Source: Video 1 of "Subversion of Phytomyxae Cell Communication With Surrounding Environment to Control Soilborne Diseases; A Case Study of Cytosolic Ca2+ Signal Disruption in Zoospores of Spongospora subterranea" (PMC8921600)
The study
The authors treat zoospores of S. subterranea, the soilborne pathogen that causes powdery scab of potato, with compounds that interfere with calcium signalling, and examine swimming, chemotaxis, root attachment and root infection.

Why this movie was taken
It is probably one of three replicate films of the untreated control, zoospores kept 10 min in deionized water; other parts of the set show zoospores in 5 µM trifluoperazine or 50 µM LaCl3. Phase-contrast light microscopy, 400x, one panel, no fluorescent marker. The suspension is in a covered chamber about 0.18 mm deep, so objects can go in and out of focus. Zoospores are spherical to ovoid cells about 4.8 µm across with one short and one long flagellum; the paper does not identify other objects in the field. Recorded at 59.94 frames per second; films for tracking were standardized to 30 s, but the playback rate of this file is not stated. No clock or scale bar.

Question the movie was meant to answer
How does an individual zoospore move in this medium, and what path and speed does it show over time?

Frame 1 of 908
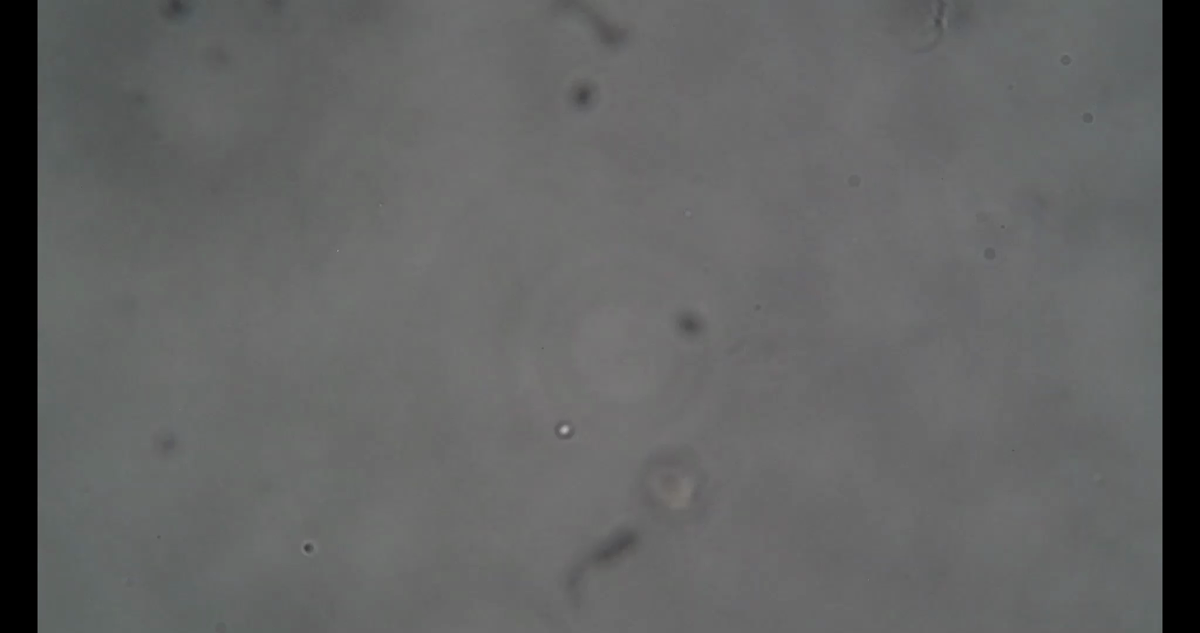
The system is the swimming zoospore of *Spongospora subterranea*, a wall-less cell about 5 µm across that must reach a potato root on its own stored energy. Two unequal flagella, driven by dynein motors sliding their microtubules, propel it. At this size viscosity dominates, so the cell stops almost as soon as beating stops, and its path is a direct readout of flagellar activity. In other flagellates, calcium entry and calcium sensors such as calmodulin adjust waveform and turning; the study asks whether similar control operates here, using lanthanum to block calcium channels and trifluoperazine to antagonise calmodulin. This film is probably the untreated baseline: deionized water supplies no root cue and almost no external calcium, so any swimming should be spontaneous.

At this moment no cell can be called swimming or resting, because one frame carries no motion. Several small round bodies are candidate zoospores: a sharp, refractile one near the centre, a darker one at lower left, and faint discs in the enlarged area, possibly cells at other depths. No flagella are resolved on them. The larger elongated, blurred bodies are unidentified, perhaps debris from the inoculum. Sustained, directed displacement, distinct from Brownian jitter or shared drift, will identify a live swimmer.

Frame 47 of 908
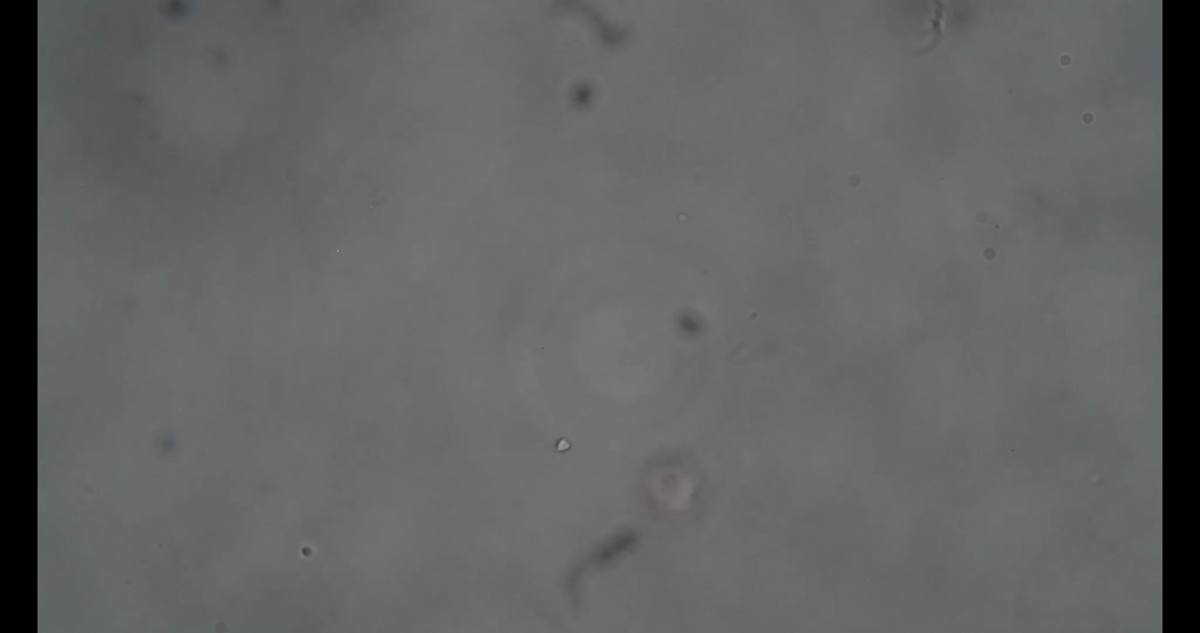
The bright, refractile cell is an actively swimming zoospore, and over this interval it swims one clockwise loop. It moves sideways, swings down toward the elongated body, turns back and climbs almost to its starting point. The path covers about fifteen cell diameters, yet net displacement is about one. The round bodies at other depths hold position and the darker one beside its path barely shifts, so flow or Brownian motion cannot explain the loop.

Turning consistently to one side implies sustained, asymmetric thrust. Probably the unequal flagella produce a steady turning torque, though drag near a chamber surface can also make swimmers circle. Thrust along the loop is not even: the cell covers only about four diameters in sixteen frames as it rounds the bottom and starts to climb, half its pace elsewhere, so it may be slowing or moving partly in depth. Its core stays bright but pales and sharpens in turn, which also suggests changing depth or rolling, and the loop may be one turn of a helix seen in projection. With no root cue supplied, this looks like spontaneous local swimming. Speed stays uncertain because the playback rate is unknown.

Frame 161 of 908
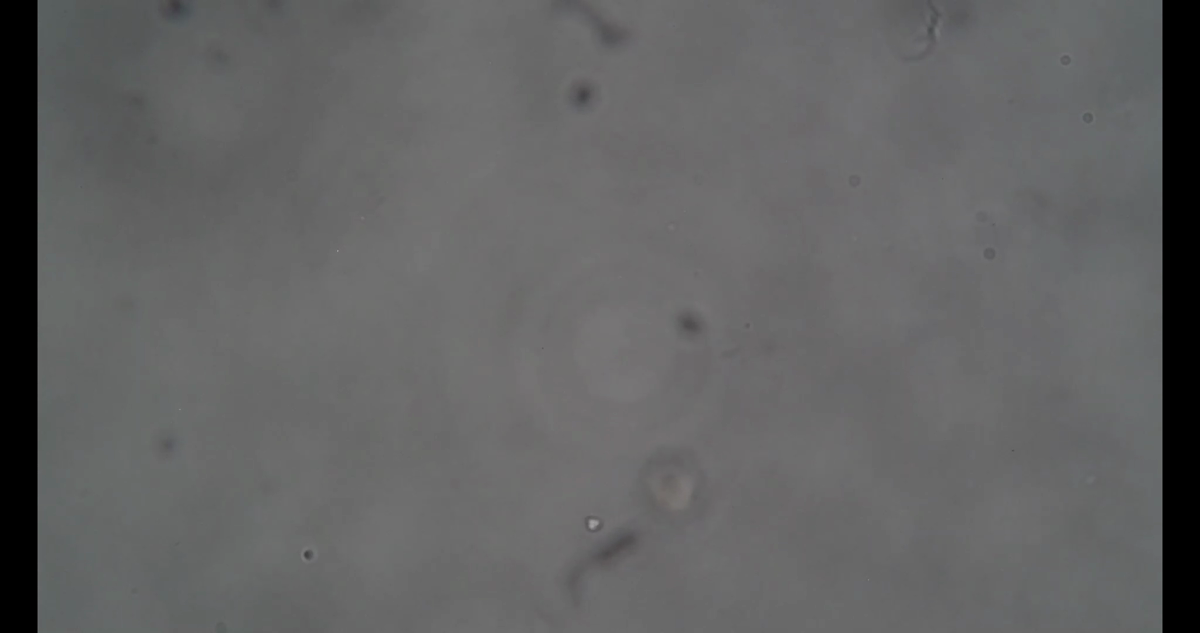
The zoospore keeps swimming vigorously but stays in one small patch, completing about two and a half clockwise turns. Every turn closes on nearly the same ring, about six to six and a half cell diameters across, and no reversal interrupts it. The path is roughly 50 diameters long, so its flagella are plainly still generating thrust. The darker round body creeps only about a third of a diameter over the same time, so flow is not carrying this cell round.

This is a lasting turning bias in the flagellar beat, perhaps reinforced by drag near a glass surface. The cell's core stays bright with a dark rim, but it pales on each pass along the flank facing away from the haloed body, so that side of the ring probably lies at a different depth. Using cell diameter as a scale, speed averages roughly 125 µm/s if playback is real-time, or half that if the file spans 30 s. Such swimming spends energy while exploring little water; nothing here shows attraction to the nearby bodies.

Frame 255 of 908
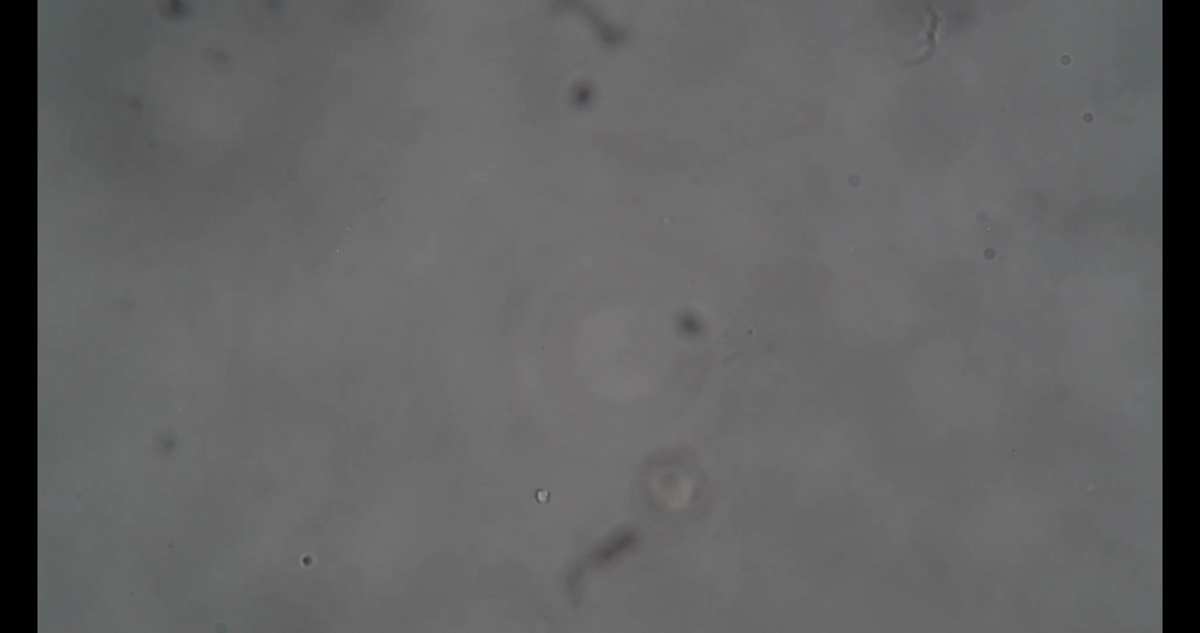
The zoospore keeps circling clockwise at a nearly constant rhythm, one turn per 41 to 44 frames, which suggests steady flagellar beating with a persistent turning bias. It completes about 2.2 turns on a ring some six and a half cell diameters across whose centre barely shifts. The darker round body creeps by less than half a diameter.

Once per turn, on the flank facing away from the haloed and elongated bodies, the cell's core loses its brightness and turns faint or slightly dark; on the opposite side it is bright with a dark rim. In phase contrast a cell that crosses the focal plane changes in just this way, so the circle is probably tilted, with one flank reaching the plane of focus and the other on one side of it. A tilted path weakens the idea that surface drag alone bends it, because a cell pinned to glass would keep one depth. Mean speed is roughly 130 µm/s at 59.94 frames/s, but half that if these 908 frames span the standard 30 s.

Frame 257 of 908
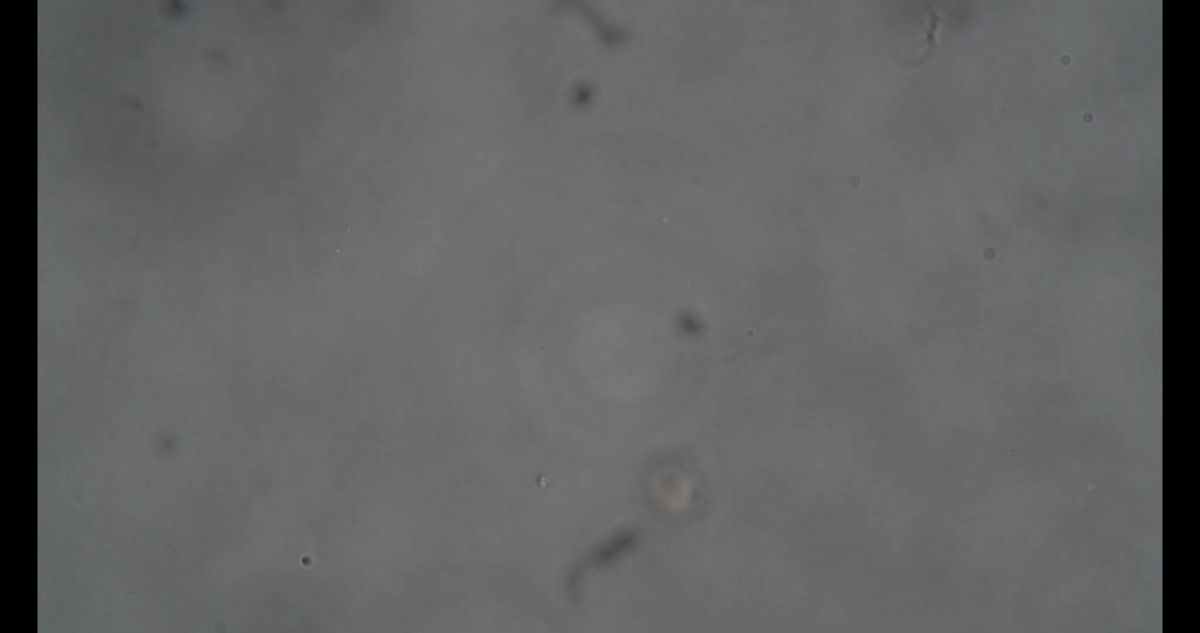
The zoospore climbs one short arc of its circle along the flank facing away from the haloed body, moving about 1.2 cell diameters away from the elongated body. The round bodies, including the darker one, stay essentially still, so its own flagella are moving it, without measurable drift. The heading matches the clockwise circling already established.

This step is longer than the 0.9 diameters expected for two frames at the average pace, but the file refreshes its picture unevenly, about eight new images per ten frames, so two-frame steps swing between less than half and more than one diameter with no change in the cell. It therefore shows no burst of thrust, and the average over whole turns is the better speed.

The cell's core falls from clearly bright to slightly darker than the background while the fixed bodies keep their contrast. This is the moment when it reaches the focal plane on this flank, which supports the tilted circle.

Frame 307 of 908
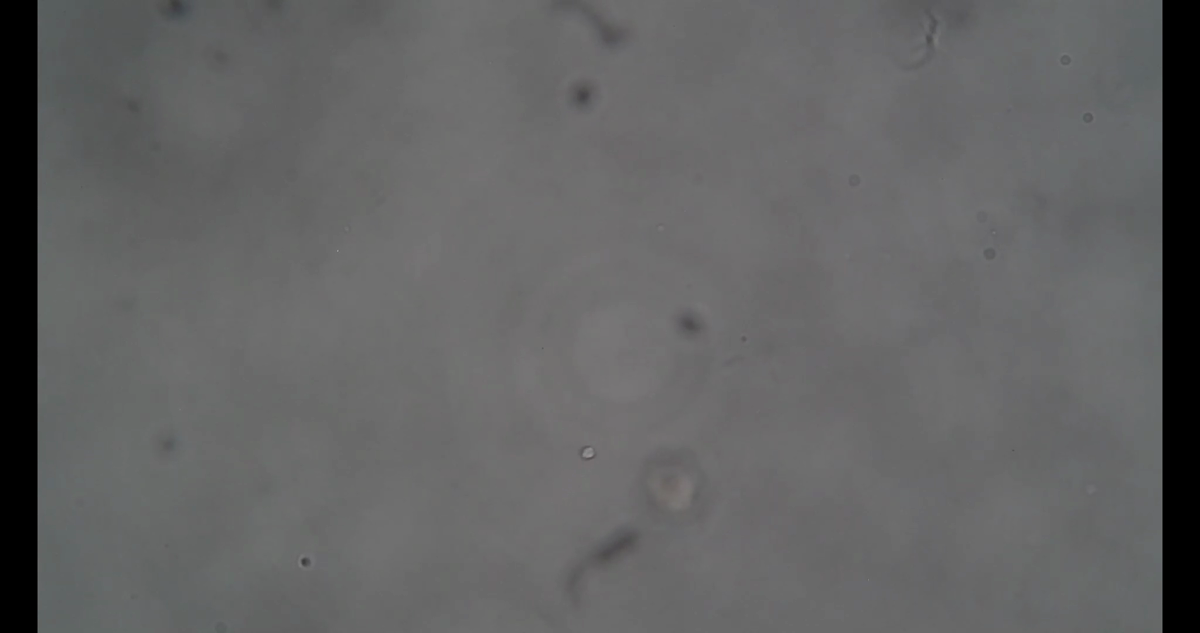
The zoospore completes about one and a quarter turns clockwise: it moves away from the elongated body, across toward the haloed round body, down beside the elongated one and back. It returns to nearly the same phase after about 42 frames, which confirms the slow-turn rhythm, with no reversals.

Averaged over eight frames or so, successive arcs are almost equal, each a little over three cell diameters, so thrust and turning bias both look steady, with no lasting pause or tumble. Probably the two flagella hold one asymmetric beat pattern, rather than switching it as in a change of course.

The cell is faint on the flank facing away from the haloed body, on both passes, and bright on the opposite and lower arcs. This again fits a tilted circle, though cell rolling could contribute. Its repeated return to the same brightness at the same place argues against much advance in depth, so this motion remains local.

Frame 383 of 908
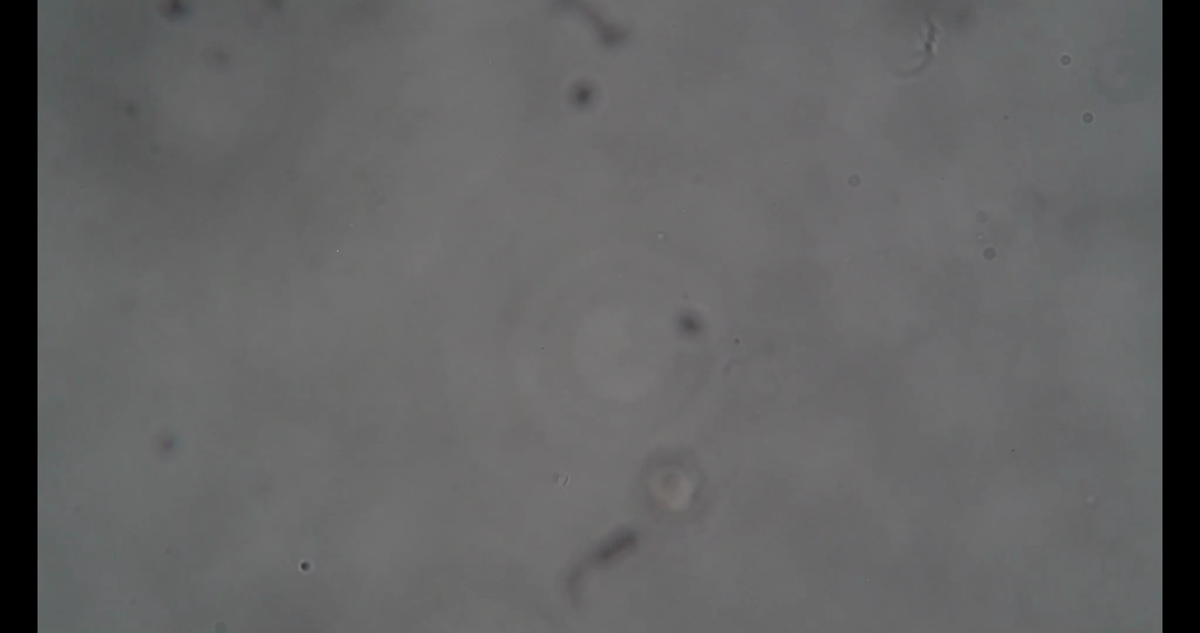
The zoospore keeps its flagella beating with almost unchanged bias and completes just under two more turns. It circles clockwise at about one turn per 42 frames, with no stall or reversal. Persistence over repeated turns makes a sustained asymmetric beat likelier than a brief course correction, although the flagella themselves remain unresolved.

The circle is slightly tighter than before, nearer five and a half cell diameters across, and the pace along it drops by about a tenth, so the cell keeps its rhythm by covering a smaller ring. Its centre moves only about half a diameter, the same way and about as far as the darker round body creeps, so weak flow can explain that shift. It does not suggest attraction: the cell passes close against the elongated body in projection, then swims away without settling or attaching.

The cell is now only a faint, split outline on the flank away from the haloed body, where it also dimmed earlier. This recurrence strengthens the tilted-orbit reading and argues that it has reached the focal plane there, not encysted or burst. The round bodies elsewhere show no active swimming.

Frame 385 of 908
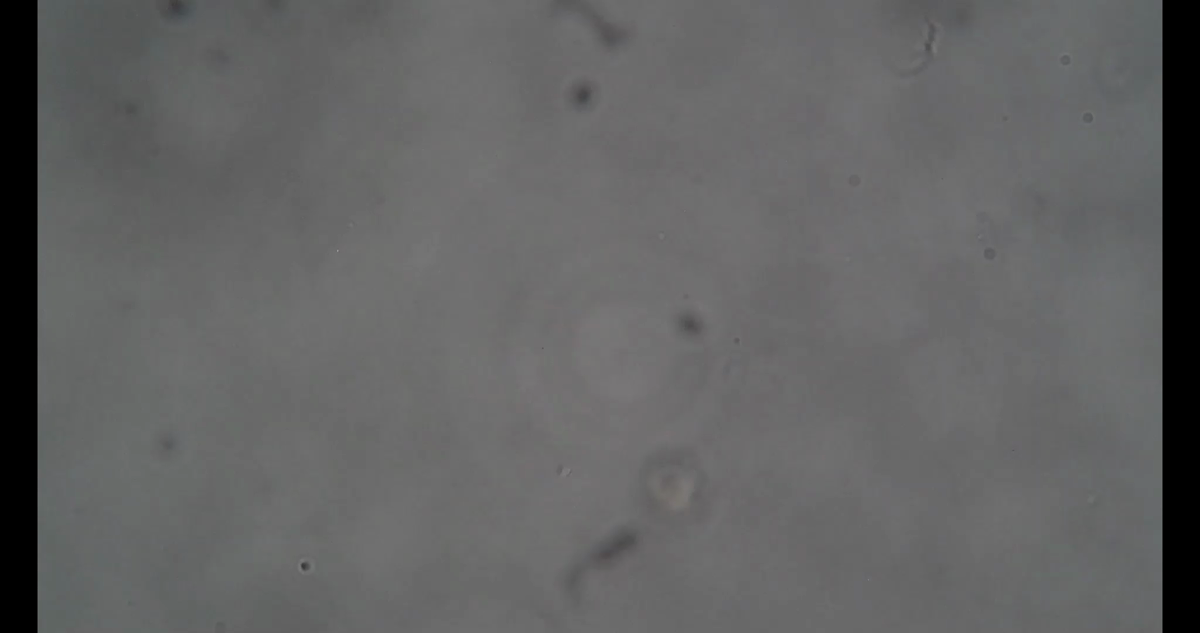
The zoospore keeps thrusting along the flank of its orbit facing away from the haloed body, moving about two-thirds of a cell diameter away from the elongated body. That direction matches the clockwise circling already seen, and the step lies within the range that the file's uneven picture refresh gives at steady speed. Flagellar output therefore looks unchanged while the cell is faint, again arguing that its faintness here reflects depth or orientation and not a stall or encystment.

The step alone would give about 100 µm/s at 59.94 frames/s, or half that if the file spans 30 s, but two frames are too few for a speed; neither this value nor the higher one from the earlier short arc marks a real change in beating.

The round bodies stay in place. One faint disc almost vanishes, but several blurred objects soften together, so this is no evidence of lysis or movement.

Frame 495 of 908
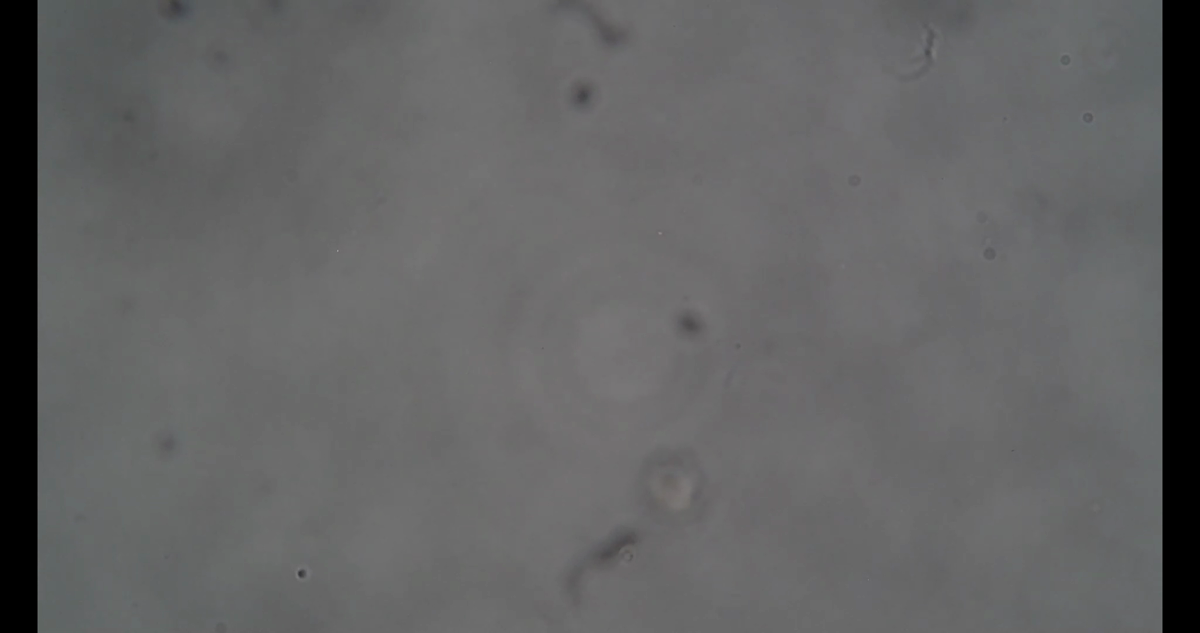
The zoospore's whole orbit moves: while it completes about 2.4 clockwise turns, the ring's centre shifts some three and a half cell diameters toward the elongated body, and the cell passes through the focal plane. It begins bright with a dark rim. It then passes through pale, angular, triangular outlines and emerges compact and dark with a bright rim on the flank away from the haloed body and along the top of the ring. The fixed bodies keep the same focus throughout, so the cell has changed depth, not the microscope.

The pale phase still recurs once per turn, so the orbit is still tilted while its average depth changes. A circling cell that also advances along the axis of its circle traces a helix, and that is the simplest reading; an asymmetric, slightly twisted beat gives such paths in sea urchin sperm (PMC4557273). The darker round body creeps only about two-thirds of a diameter in a similar direction, so flow cannot account for most of the shift.

Progress is not uniform. At the bottom of the first ring the cell covers only about two and a half diameters in twelve frames, less than half its usual pace, just before it pales and the orbit starts to move; it may be turning into depth or briefly weakening its thrust. It overlaps the elongated body mid-interval and leaves again, so the present overlap need not mean attachment.

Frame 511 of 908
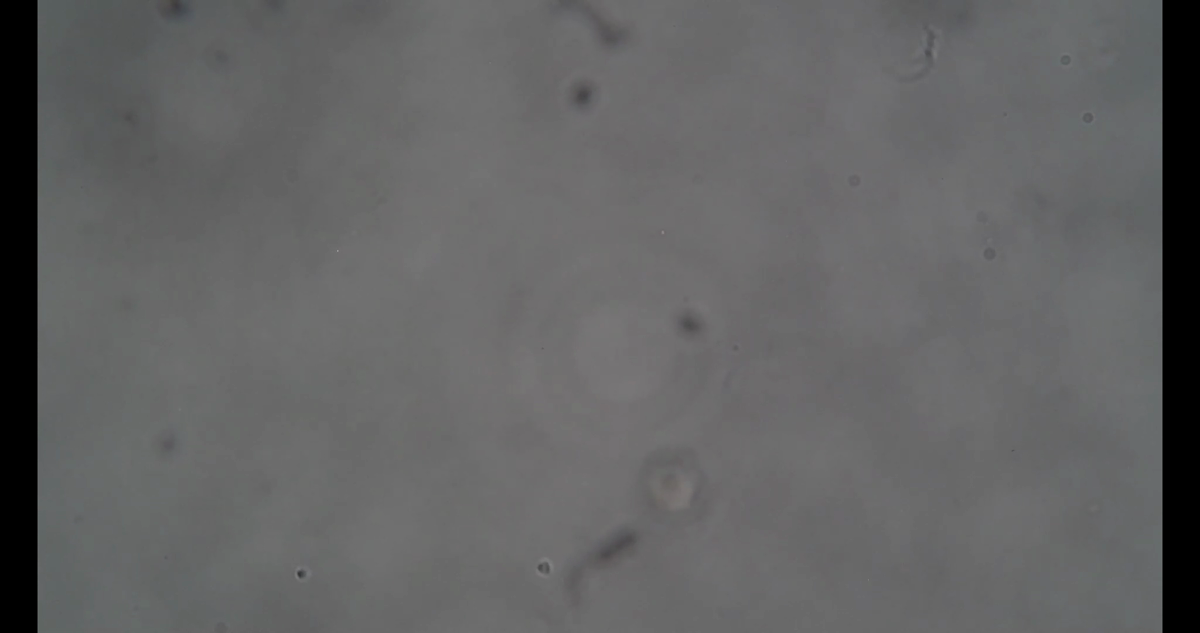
The zoospore swims straight past the elongated body, so the overlap in the previous note was a passing one in projection and not attachment. It slides down along that body, crosses its thin tail and emerges on the far side, with no visible stall. The net shift is about six cell diameters. The elongated body is neither pushed nor dragged, and it is blurred while the emerging zoospore is sharp, so the two probably lie at different depths.

This bowed path is the lower part of the same clockwise circle. At one turn per 42 frames, 16 frames should carry the cell a little over a third of a turn, close to what it covers. Flagellar thrust and turning bias therefore look unaltered by the close pass, with no sign of an avoidance or attraction response.

The darker round body and the faint discs hold still, so flow cannot explain this displacement. Whether the orbit's centre is still migrating cannot be judged from one arc.

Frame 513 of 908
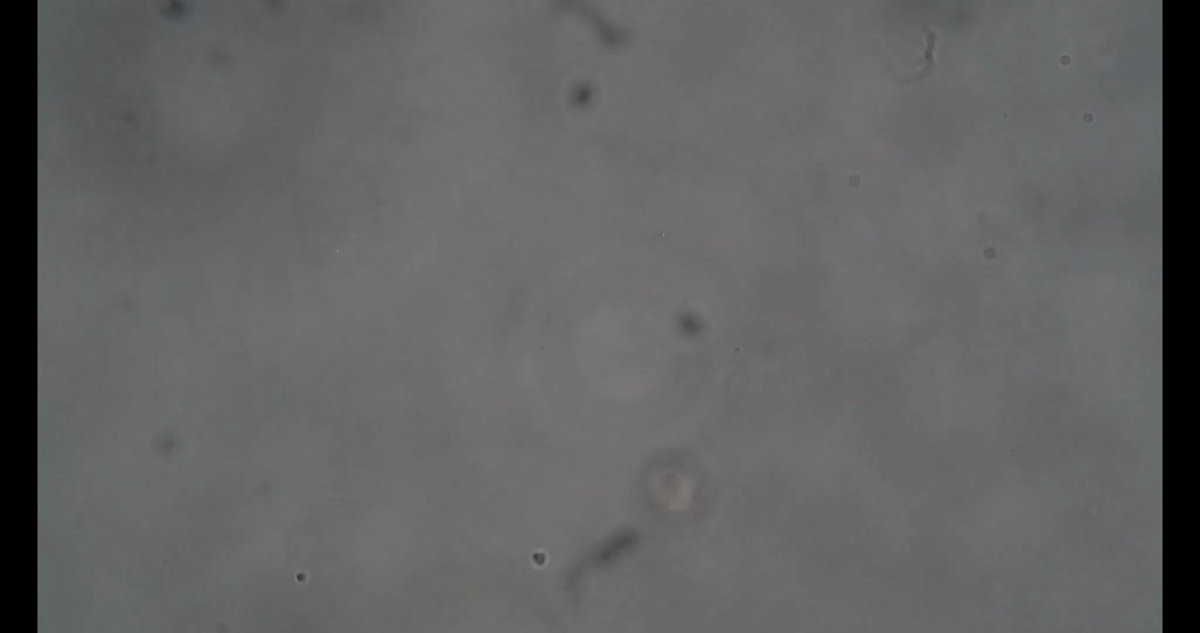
The zoospore has rounded the bottom of its circle and is now climbing the flank facing away from the haloed body, so its turning bias carries on after the close pass. It moves about three-quarters of a cell diameter, mostly upward, as expected for two frames of clockwise circling at about one turn per 42 frames. So short a step cannot show whether flagellar output has slackened or surged.

The cell changes from a pale outline to a compact dark body with a bright rim. Earlier it was merely faint on this flank, and bright on the opposite one. The same side of the ring is still the darker side, but the whole ring now lies further through the focal plane, which fits an orbit that keeps its tilt and has moved in depth.

The darker round body shifts perhaps a quarter of a diameter the opposite way, so flow does not carry the zoospore here, but so small a step cannot show that it swims.

